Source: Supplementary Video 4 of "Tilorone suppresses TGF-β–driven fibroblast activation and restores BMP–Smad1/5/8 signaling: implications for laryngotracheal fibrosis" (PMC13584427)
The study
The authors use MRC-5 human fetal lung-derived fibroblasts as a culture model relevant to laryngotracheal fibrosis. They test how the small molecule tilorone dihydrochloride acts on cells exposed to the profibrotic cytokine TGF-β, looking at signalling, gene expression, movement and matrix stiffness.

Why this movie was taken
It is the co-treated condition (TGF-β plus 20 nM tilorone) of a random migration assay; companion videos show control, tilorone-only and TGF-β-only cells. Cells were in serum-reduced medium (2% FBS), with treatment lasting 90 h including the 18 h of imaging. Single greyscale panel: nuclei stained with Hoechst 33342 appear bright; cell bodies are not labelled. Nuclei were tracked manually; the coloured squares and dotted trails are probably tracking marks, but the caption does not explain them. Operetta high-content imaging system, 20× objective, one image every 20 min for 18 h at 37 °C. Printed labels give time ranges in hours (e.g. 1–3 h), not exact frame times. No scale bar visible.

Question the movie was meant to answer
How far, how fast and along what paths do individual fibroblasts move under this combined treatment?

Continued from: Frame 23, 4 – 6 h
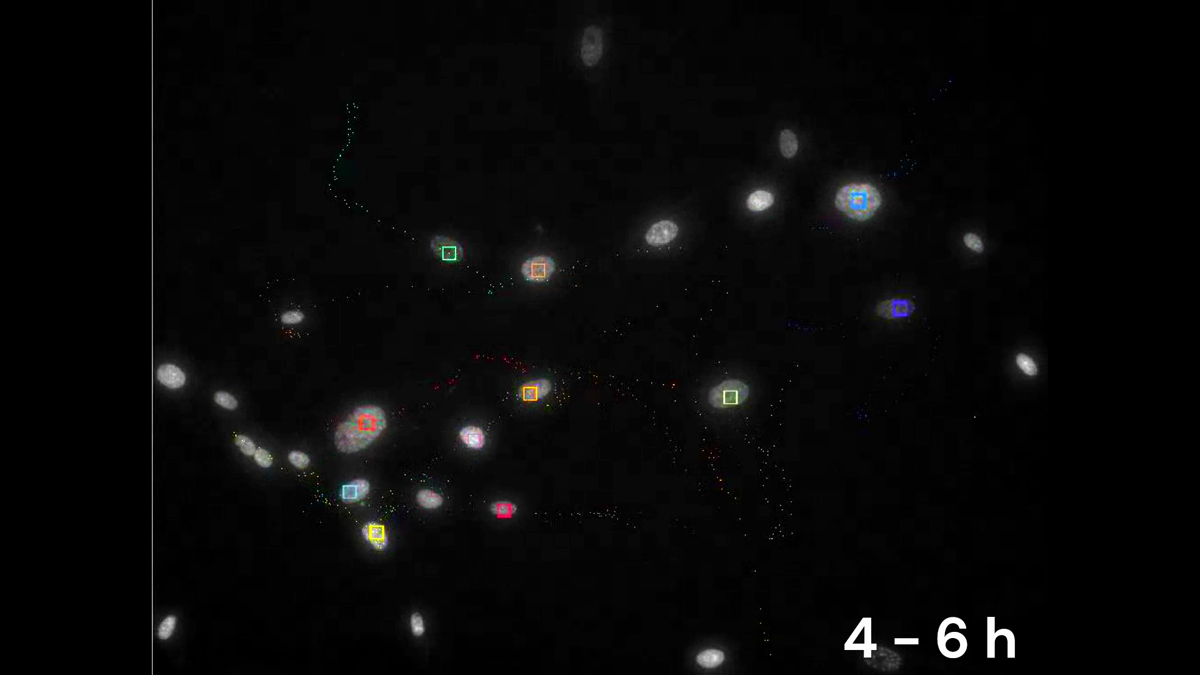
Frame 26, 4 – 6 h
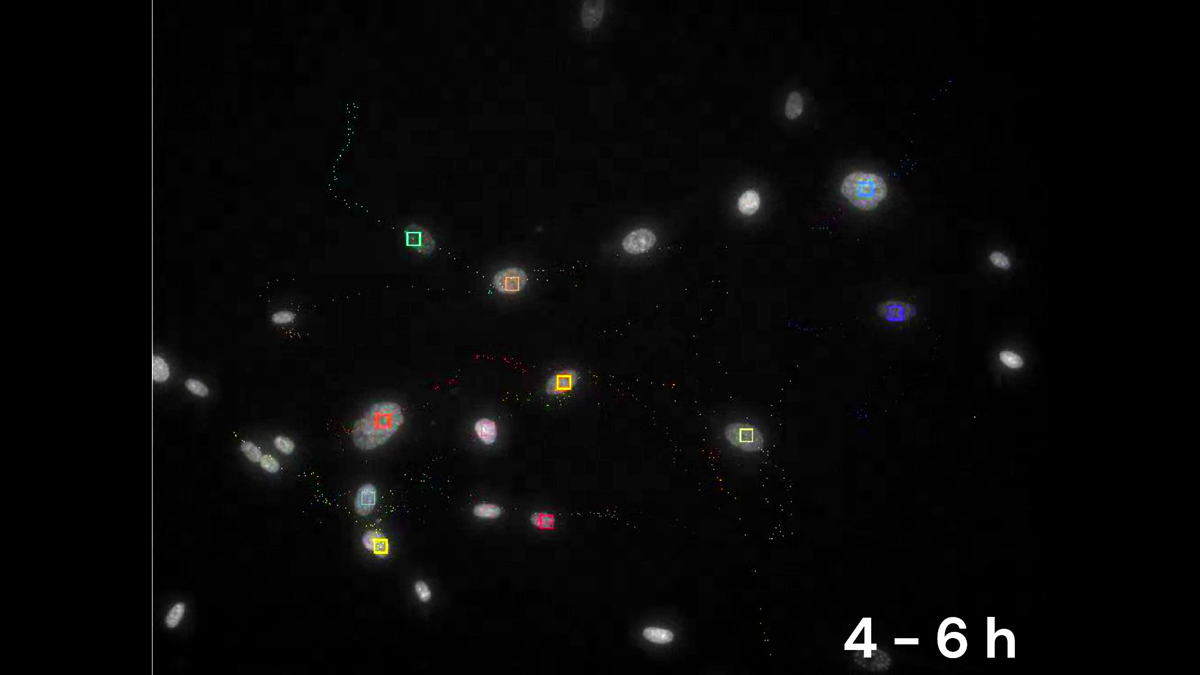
The loose group keeps spreading toward the open centre, but its cells do not simply repel one another. Two small nuclei run the same way in tandem, and the rear one covers about two of its own lengths, gaining on the leader as it elongates along its path. Following a leader could mean contact, guidance by matrix or tracks left on the substrate, or chance; simple mutual avoidance would not predict it. A compact nucleus below also heads inward, while another closes on the adjoining pair, which still moves as a unit.

On the sparse side, a dim oval nucleus travels away from the centre and its long axis swings as it goes, probably as its cell's actin forces reorient. A bright nucleus near the large one turns by roughly 45° with little travel, so reorientation and migration can be uncoupled. Upper cells leave in divergent directions, and a lower-edge cell accelerates late. These fibroblasts remain motile and unevenly fast, with no visible division.

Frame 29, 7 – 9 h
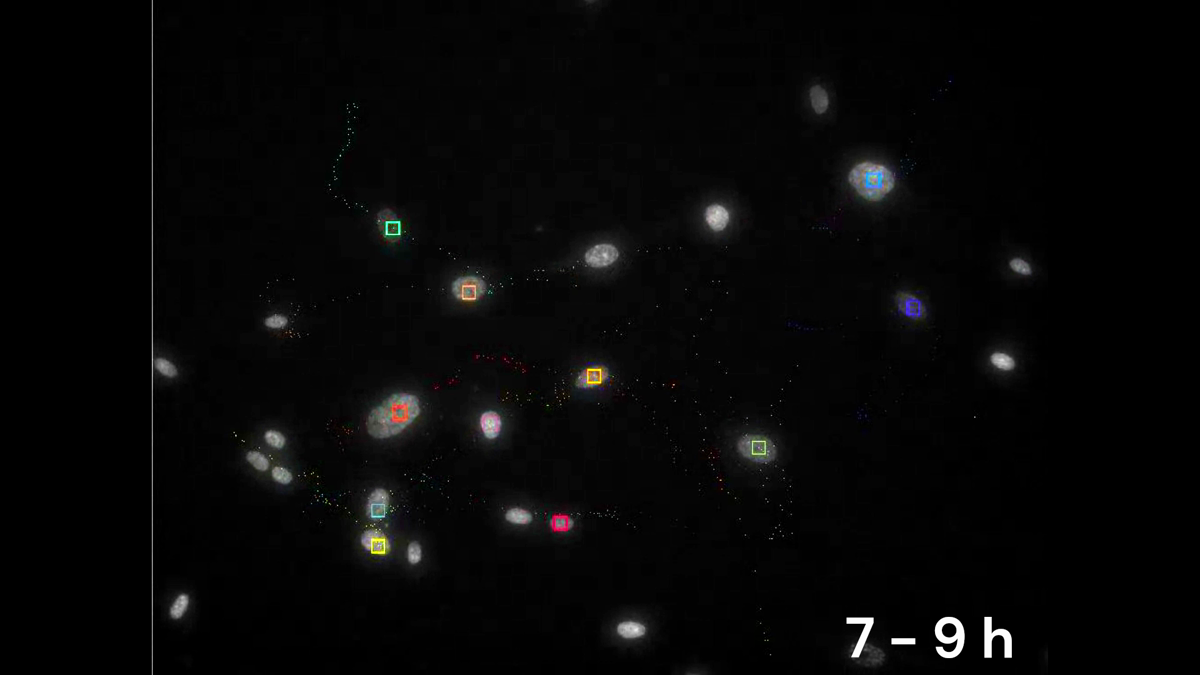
The adjoining pair in the loose group is finally opening. The two nuclei draw steadily apart until a clear gap lies between them, which weakens my earlier idea of one binucleate cell. They are more likely two cells, perhaps daughters or attached neighbours, now loosening their contact.

Along the upper side, three fibroblasts run the same way in a loose file, each covering roughly its nuclear length and keeping its spacing, with a dimmer cell moving off ahead. A central cell just below runs the opposite way, so drift cannot explain the file. The cells may share a polarity cue, such as aligned matrix laid down earlier, or simply coincide in direction.

The tandem pair persists, its rear cell still gaining while the leader's nucleus becomes rounder. Below the group, a small compact nucleus moves little at first, then darts up beside a nearly stationary neighbour, showing how intermittent crawling can be. No nucleus visibly divides or fragments.

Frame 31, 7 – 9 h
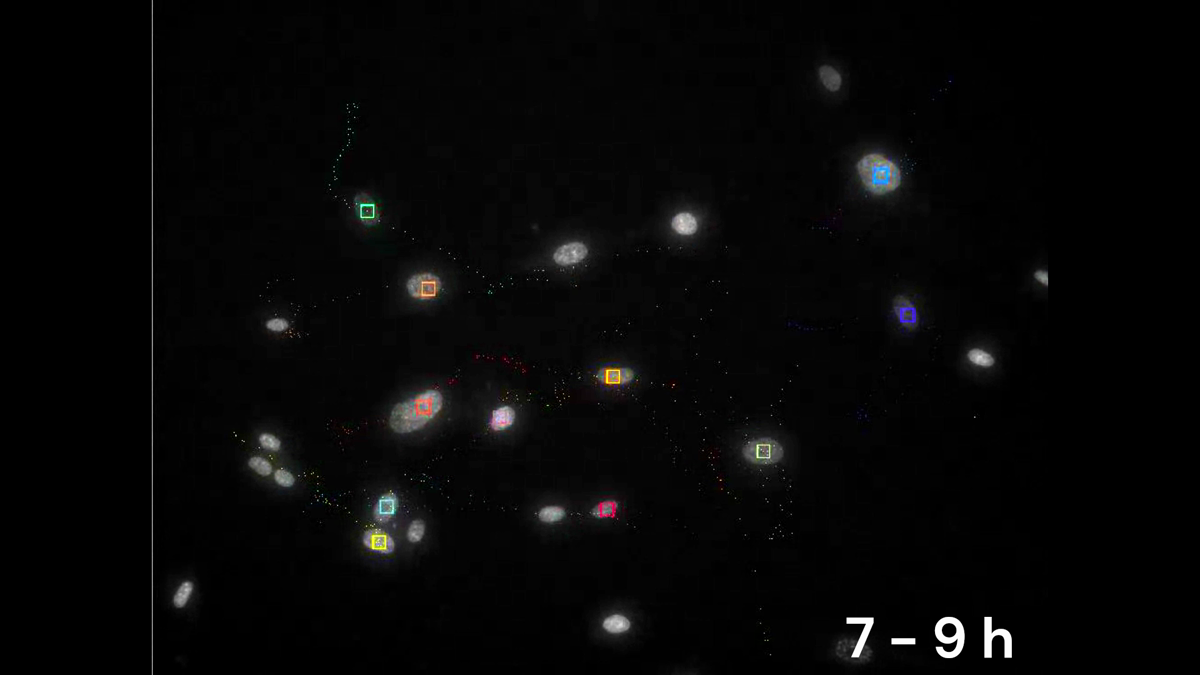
Two neighbouring streams of fibroblasts are now crawling in opposite directions. The upper file of three keeps its heading, its lead cell moving more than a nuclear length and drawing slightly ahead. Just below, the loose group's large nucleus, the rounded one beside it, a central oval one and the tandem pair all move the opposite way. Drift cannot produce such counterflow. Lines of aligned matrix could allow travel both ways along one axis, but fibres are unseen and chance agreement remains possible.

In the tandem pair both cells speed up late, but the leader pulls away and widens the gap. The rear cell is therefore probably not pushing it, although following remains possible. The central nucleus lengthens and swings into line with its path, probably as its cell polarises. Below the group, the compact nucleus makes another quick step past its neighbour, then slows, while three small nuclei at the outer flank barely move. On the sparse side, two cells part, one crossing the field edge. No nucleus divides.

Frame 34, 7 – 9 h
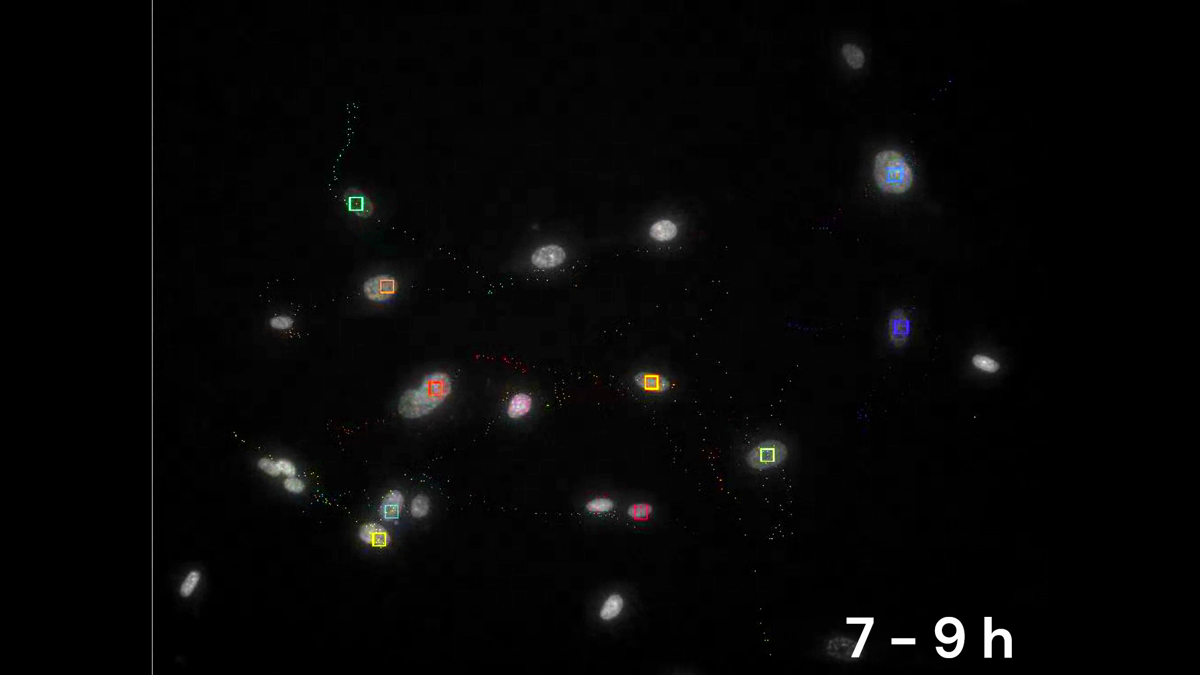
The two opposing streams of fibroblasts persist, but each cell sets its own pace. The upper file's lead cell makes a late burst and outruns its followers, which keep their spacing, so the file is not moving as a mechanically coupled unit. In the tandem pair both cells speed up and the rear one gains again, reversing the earlier widening. Such alternation fits individual cycles of protrusion and rear release along a similar heading, with or without a shared track.

The loose group's large nucleus now shows a notch separating a brighter lobe from a dimmer one. My earlier reading of one large nucleus may be wrong: two overlapping nuclei could be starting to slide apart, although a single indented nucleus would look similar.

At the outer flank, one of three small nuclei moves in late and abuts another, while the compact nucleus below draws level with its neighbour. The isolated lower nucleus swings its long axis with little travel.

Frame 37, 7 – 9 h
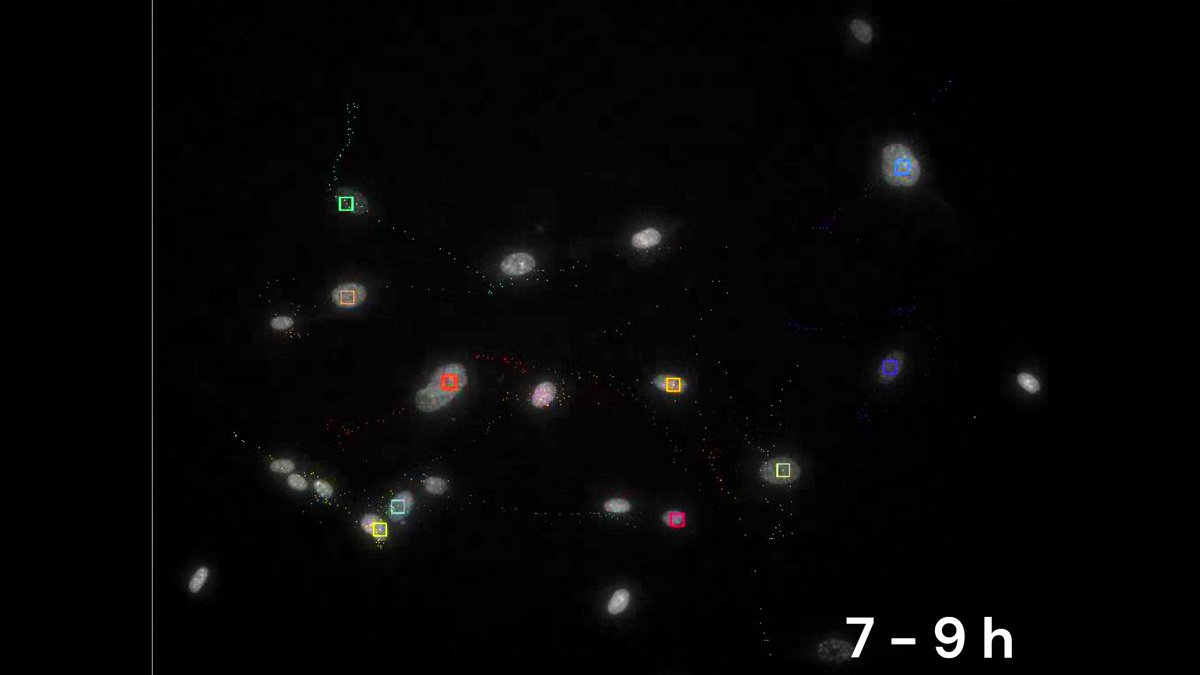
Three small cells at the loose group's outer flank are uncoupling. The upper two started side by side; one slid down against the third until their nuclei overlapped, and late in the interval one nucleus ran clear, leaving all three in a spaced line pointing inward. The overlap hides which cell left, but so brief a meeting suggests weak or quickly released contacts.

The notched large nucleus travels toward the open centre without lengthening or its lobes parting. That weakens my idea of two nuclei sliding apart and favours one indented nucleus, or two carried together, perhaps in a single cell.

The two opposing streams continue. In the upper file the first two cells keep pace while the last lags, and in the tandem pair the leader pulls away again, so speeds still fluctuate cell by cell. Below the large nucleus, one cell moves off as a bright one closes on its neighbour. On the sparse side, two cells take long, divergent runs. No nucleus divides or fragments.

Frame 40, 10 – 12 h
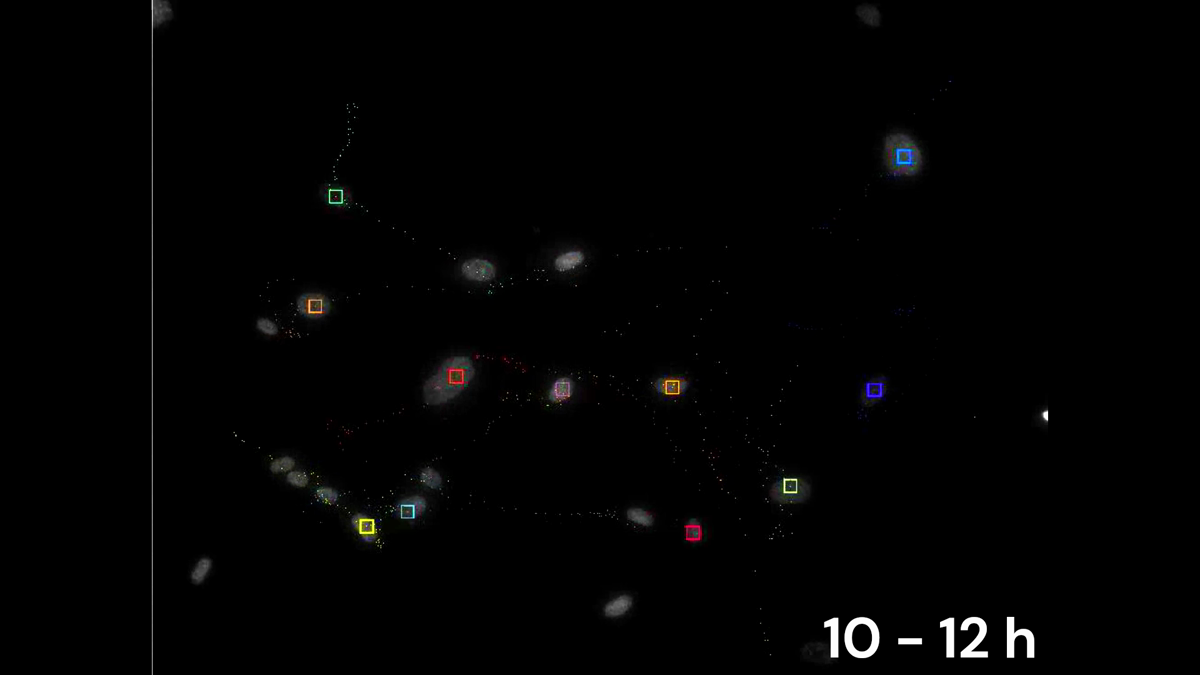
The upper file closes up because its last fibroblast, which had been lagging, runs nearly three of its own nuclear lengths, faster late, and gains on the steadier cell ahead. Its nucleus becomes narrow mid-run and then broadens, probably reflecting temporary stretch, tilt or compression as the cell pulls forward. The opposing stream is uneven: the central oval nucleus nearly stops and the rounded one closes on it. The tandem pair keeps going but bends its course together, the rear nucleus turning into the new heading.

In the loose group, the bright cell and the neighbour it had approached part in opposite directions, which fits brief contact followed by repolarisation. The isolated lower nucleus rotates with almost no travel.

Nearly all nuclei dim in the very image where a small, intensely bright body appears at the field edge on the sparse side, so the display has probably rescaled to that body and chromatin has not decondensed. An ordinary oval nucleus had just slipped across the same edge nearby. The body could be that nucleus after sudden condensation, mitotic or dying, or another cell; cut off by the edge, it cannot be identified.

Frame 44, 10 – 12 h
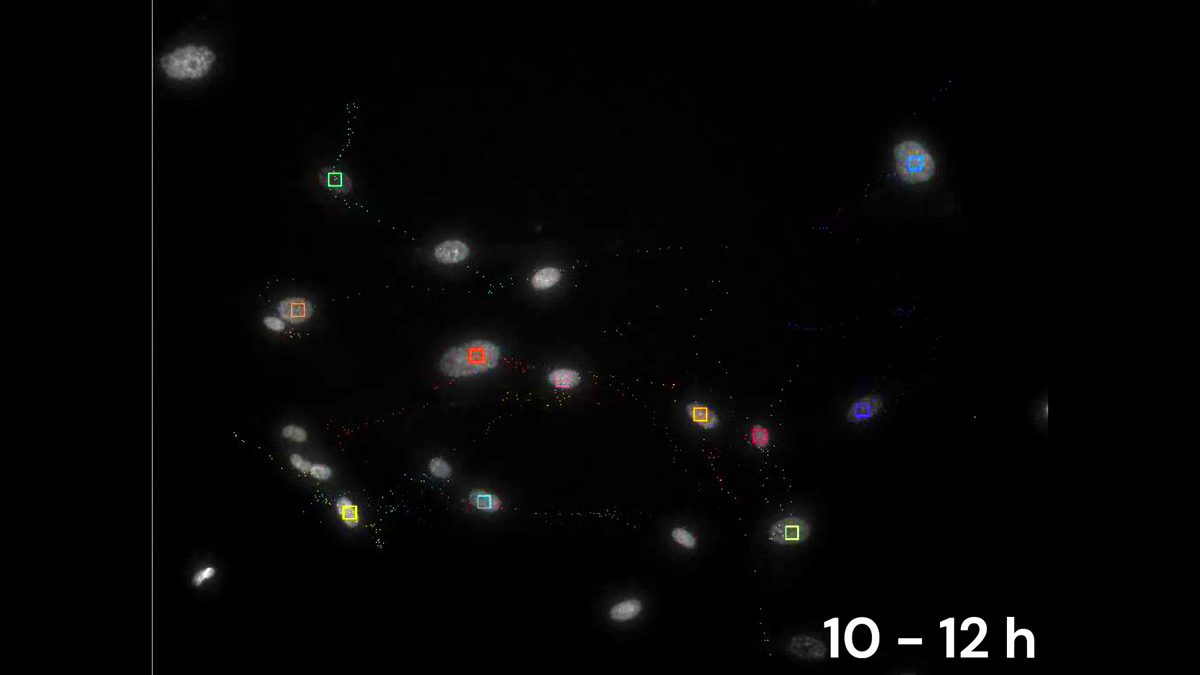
An isolated fibroblast beyond the loose group's outer flank suddenly collapses its nucleus. The oval nucleus keeps its size while creeping slightly, then within one 20-min step it bends, loses about a quarter of its area and brightens mainly at one end, the other staying paler. Mitotic entry usually condenses chromatin throughout the nucleus, so this lopsided collapse fits pyknosis of a dying cell somewhat better, although a tilted mitotic figure remains possible. Separating chromosome sets would decide it. Ordinary nuclei brighten together as the very bright body at the sparse-side edge almost slips out of view, so their earlier dimming was probably display scaling.

The tandem pair splits: the leader makes a long, steady run toward the central oval cell while the rear one keeps going forward. A durable leader–follower link is therefore unlikely. In the loose group, one cell darts toward the open centre and then slows, while its former neighbour backs off, fitting repolarisation after contact. Among the three small cells, one pulls away as the other two abut, again suggesting transient contacts. The upper file's first cells diverge from its last, which turns aside.

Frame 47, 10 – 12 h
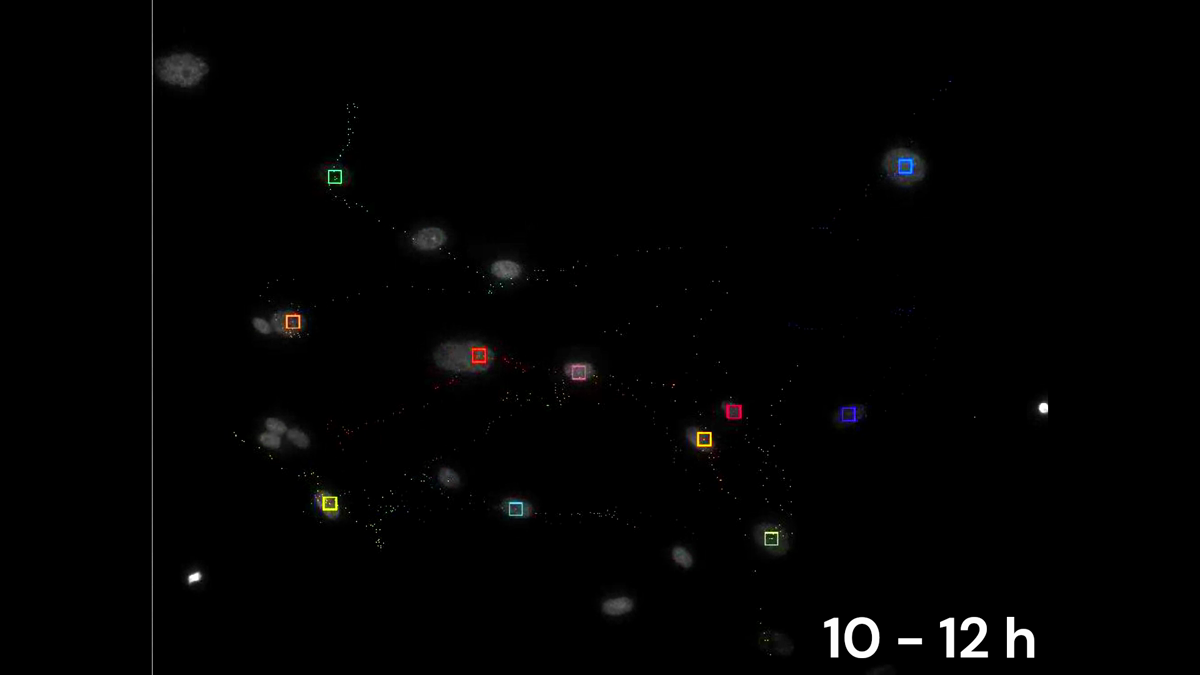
The collapsing nucleus draws in further, from a bent bar with flared ends to a compact block about a third of its former area, with no separated chromosome sets. A turning metaphase plate could still fit, but continued shrinkage after a lopsided collapse makes pyknosis more likely. The bright body at the sparse-side edge shifts fully into view with the whole field and proves to be a small sphere, also mitotic or dying. Ordinary nuclei dim again as it does so, as expected if the display scales to these bright objects.

The three small cells regroup: the overlapping pair moves back outward to meet the third, then its nuclei resolve, leaving a tight triangle. Repeated parting and meeting suggests reversible contacts.

The upper file's last cell gains on the one ahead, while two cells toward the centre run the opposite way. Between the centre and the sparse side, two neighbours converge and shift past each other in opposite directions. The large notched nucleus shows a clearer curved internal boundary without lengthening, which revives overlap of two nuclei but does not exclude a fold.

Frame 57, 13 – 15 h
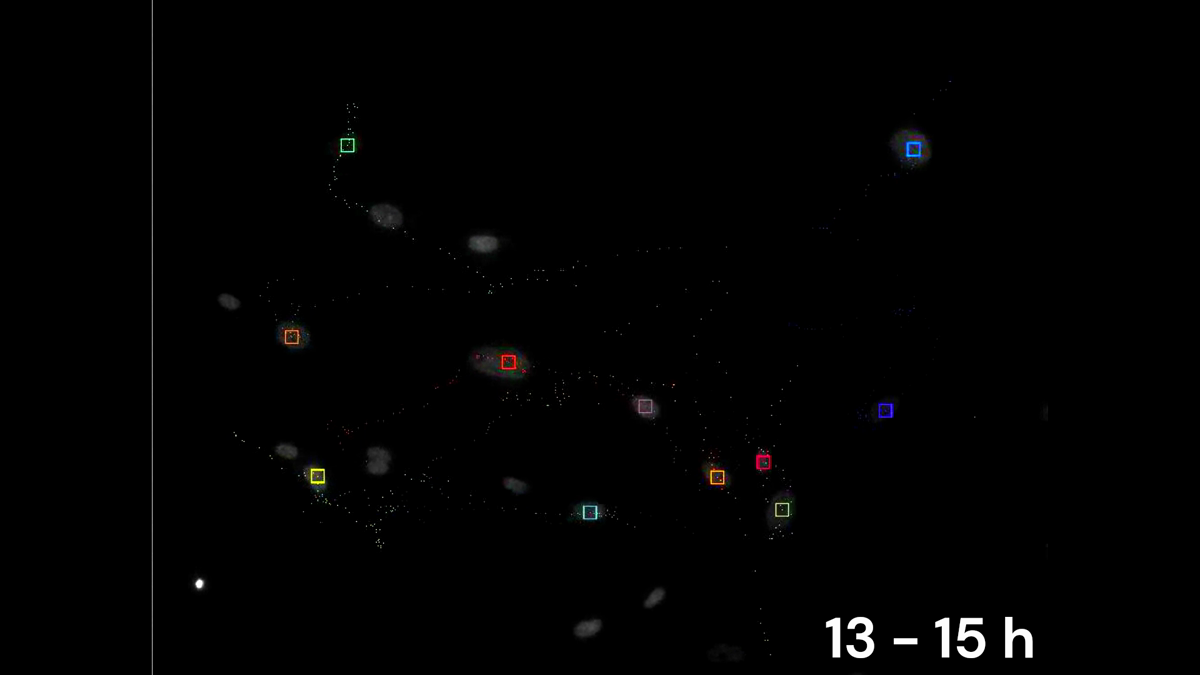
Two central fibroblasts meet nearly head-on, and one abruptly reverses. The cell ahead of the large nucleus travels inward as another comes toward it, slowing until a gap of about two nuclear lengths separates them. The slowing cell then darts back while the first continues after it. This fits contact inhibition of locomotion, with touching protrusions collapsing and the rear becoming a new front, but spontaneous repolarisation remains possible.

In the trio at the loose group's outer flank, two cells run inward together for nearly four nuclear lengths and rotate around each other, leaving the third behind. Their contacts are thus reversible, yet can last through a shared move. Higher on that flank, a small cell parts from its larger neighbour.

The collapsed nucleus shrinks to a bright sphere about a quarter of its former area, without separating chromosomes, and stays put. Prolonged compaction now makes pyknosis more likely, although mitotic arrest cannot be excluded. The bright body at the opposite edge also holds its place and size, drifting partly out of view only when the whole field jitters; it is probably a second dying or dead cell.

